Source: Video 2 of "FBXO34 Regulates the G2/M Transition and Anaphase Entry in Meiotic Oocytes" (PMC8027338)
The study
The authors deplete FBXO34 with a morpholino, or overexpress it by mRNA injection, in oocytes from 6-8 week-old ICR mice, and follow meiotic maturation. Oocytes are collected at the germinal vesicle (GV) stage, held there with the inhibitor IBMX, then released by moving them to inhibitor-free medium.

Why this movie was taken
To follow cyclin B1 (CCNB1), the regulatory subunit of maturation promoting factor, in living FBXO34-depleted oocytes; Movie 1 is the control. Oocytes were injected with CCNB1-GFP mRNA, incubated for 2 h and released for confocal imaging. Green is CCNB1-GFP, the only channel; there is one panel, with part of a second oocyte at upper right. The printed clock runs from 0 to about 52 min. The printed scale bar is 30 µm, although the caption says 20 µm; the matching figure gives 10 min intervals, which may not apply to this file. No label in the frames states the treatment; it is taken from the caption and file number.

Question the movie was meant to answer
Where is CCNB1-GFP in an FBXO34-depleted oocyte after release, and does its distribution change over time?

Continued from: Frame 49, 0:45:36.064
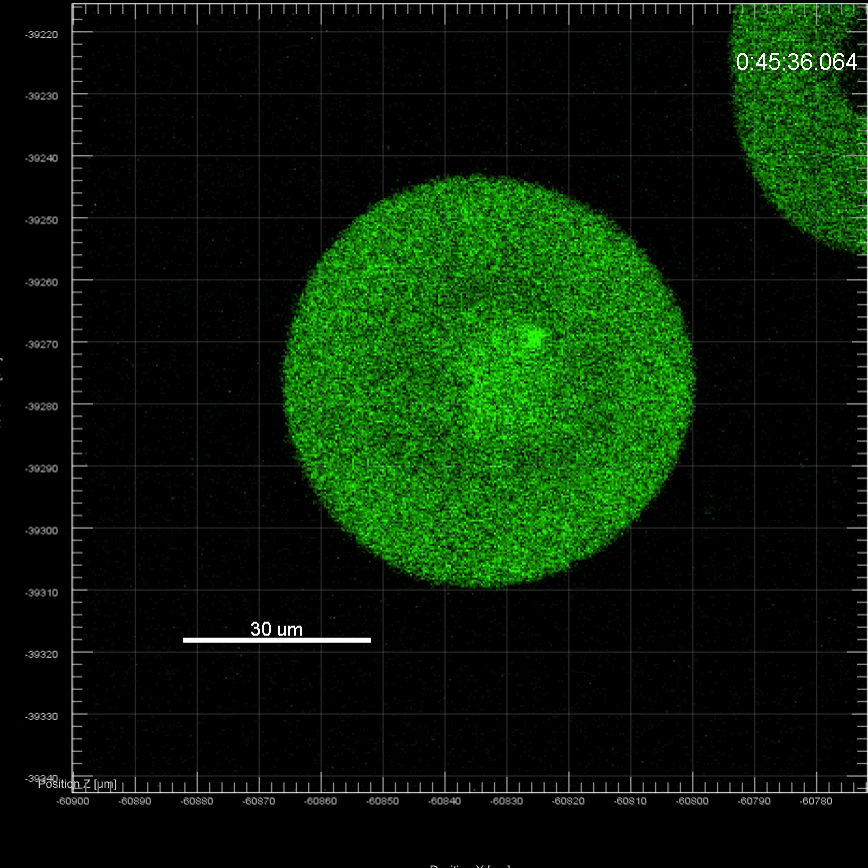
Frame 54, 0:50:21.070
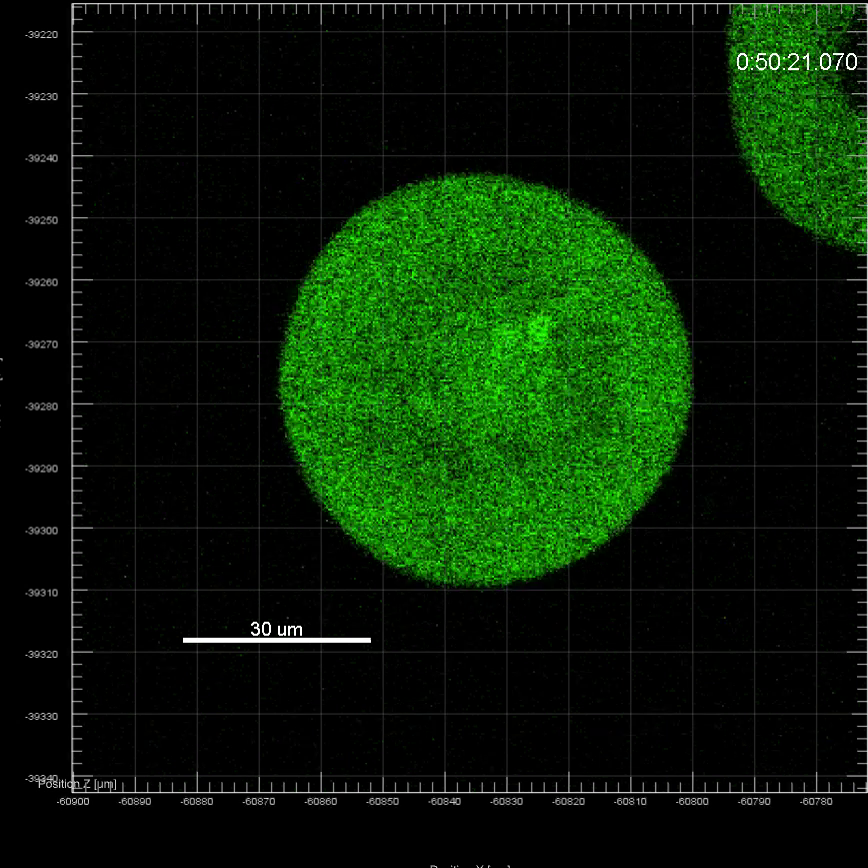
The oocyte is losing the last of its CCNB1-GFP surplus from the old GV site, as expected when nucleoplasm mixes with cytoplasm after envelope breakdown. The central haze, still compact at 48 min 27 s, is now fainter and less bounded, and the dim ring around it looks more irregular. Mixing organelles could explain both changes, although a small shift in focus could contribute. The cytoplasm and the neighbour both stay within about 2–3% of their previous brightness, so nothing here calls for large-scale cyclin destruction.

The bright spot persists in this new exposure, displaced by about 1.5 µm relative to the cell, dimmer and reshaped, with a weaker patch beside it. A structure that outlasts much of the haze probably binds or traps the reporter, so it could be condensed chromosomes, a microtubule-organizing centre or a reporter aggregate; no spindle can be identified.

The neighbour keeps its dark interior, consistent with an intact GV. The control oocyte shows a similar fading haze, so this fading does not set the presumed depleted oocyte apart.

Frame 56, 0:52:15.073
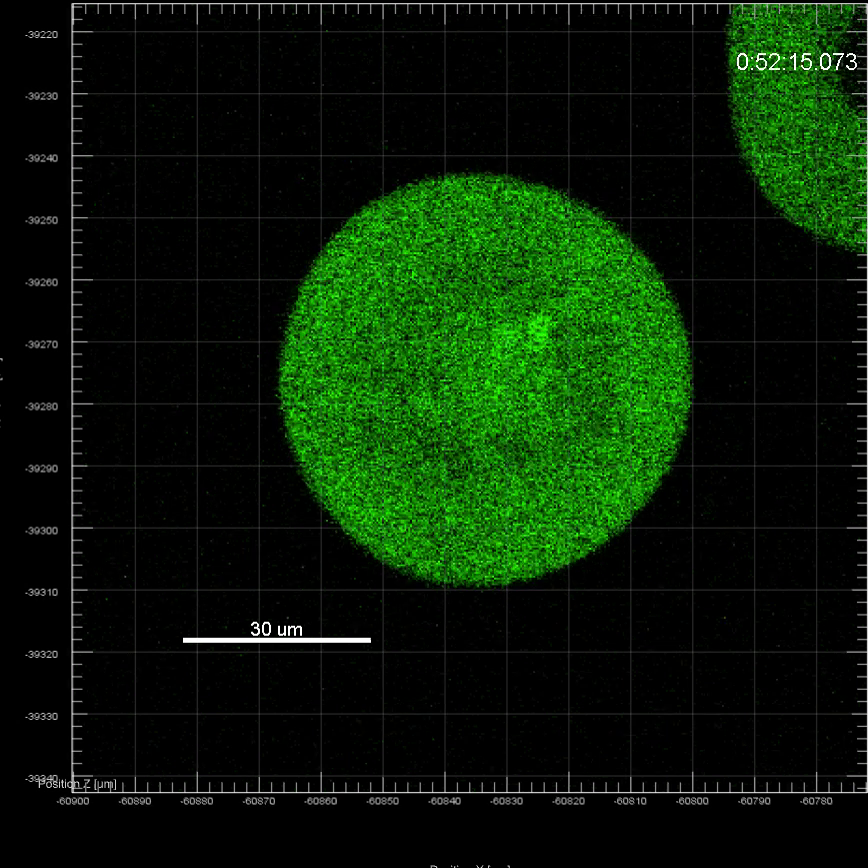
The oocyte shows no further redistribution of CCNB1-GFP as the recording ends. The reporter remains spread through the cytoplasm, with the same small bright spot, weaker patch and faint haze at the old GV site. The signal's grain repeats, so this is probably the same held exposure and does not show that the spot is stable.

Across the movie, cyclin B1 went from cytoplasmic, to concentrated in the GV, to dispersed after probable envelope breakdown. The cytoplasm ends about 13% below its level before nuclear entry, while the neighbour does not dim, so modest destruction cannot be excluded even though there is no collapse of the signal. Nuclear import and probable breakdown worked in this oocyte. If FBXO34 was depleted, its loss did not block either step here, though incomplete knockdown or extra MPF from the injected cyclin B1 could explain that. The neighbour's interior is still dark, so the two oocytes differ in timing or ability to resume meiosis. Probable breakdown near 30 min is early, since about 55% of control oocytes had broken down by 1 h in another study (PMC4418673), but the clock may have started some time after release.

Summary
A prophase-arrested mouse oocyte keeps MPF (CDK1–cyclin B1) inactive until cAMP falls. In normal oocytes, cyclin B1 then enters the GV shortly before the envelope breaks down. Here CCNB1-GFP stayed cytoplasmic and largely out of the presumed GV through about 16 min, so export probably outweighed import, although the nuclear signal rose slightly between the first two exposures. By 20 min 54 s it had become concentrated in the GV behind a sharp border, as expected if import now dominated and the envelope still held, and the cytoplasm was about 14% dimmer. By 30 min 24 s only a ragged, patchy remnant was left, probably because the envelope was opening. By 40 min 51 s only a faint haze and one bright spot remained, and by 50 min the haze had faded further. Dispersal is the simplest explanation, but the cytoplasm regained only about 2% and ended about 13% below its starting level while the neighbour did not dim, so some cyclin destruction cannot be excluded. New exposures appear about every 10 min, so each step could have been much faster. The neighbour's interior stayed dark throughout.

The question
CCNB1-GFP was cytoplasmic at 0 and 16 min, nuclear by 20 min 54 s, patchy at the old GV site at 30 min and largely dispersed from 40 min 51 s. The distribution clearly changes. The control oocyte in Movie 1 follows the same sequence: excluded through 19 min 57 s, nuclear by about 21 min, still nuclear and sharp-edged in the exposure shown from about 30 min, and reduced to a haze from about 41 min. The oocyte here is therefore not delayed, and its envelope may have opened up to one exposure earlier. No frame confirms the treatment. If this oocyte is depleted, FBXO34 loss blocked neither nuclear entry nor probable breakdown in it. Incomplete knockdown or rescue by the injected cyclin B1 could also explain this; injected cyclin B1-GFP restored breakdown after depletion of CenpH (PMC5394759). Swapped files would not change the picture, because both movies show entry and dispersal. Knockdown confirmation and many more oocytes are needed to judge timing.

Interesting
First, a spot roughly 3 µm across at the edge of the old GV site outlasts much of the surrounding reporter (40 min 51 s to 52 min). It could be a microtubule-organizing centre, condensed chromosomes or an aggregate. I am confident it persists across two exposures, but not of its identity. The control shows only a fainter spot beside its haze. Live DNA and pericentrin markers, with GFP alone as a control, would test this.

Second, the nuclear reporter breaks into clumps before dispersing (30 min 24 s). This could mean that a partly open envelope or transient binding delays its mixing. The clumps are clear, the cause is uncertain, and the control's exposures happen not to show such a stage. Imaging every 10–20 s with a lamin marker and an inert nuclear reporter would separate these.

Third, the cytoplasm loses about 14% of its signal when the nucleus fills and does not recover it after probable breakdown; the control behaves similarly. Part of the reporter may be destroyed around nuclear entry, or a non-linear display and single optical section may mislead. The dimming is clear, its cause is not. Unclipped whole-volume imaging with a non-degradable cyclin B1 reporter would test this.

Fourth, the neighbour keeps a dark interior while the main oocyte completes its switch. MPF activation may be timed by each oocyte separately, or the neighbour may be unable to resume. The difference is fairly clear, although the neighbour is cut off. Longer recordings of many whole oocytes with a CDK1 activity sensor would distinguish delay from arrest.

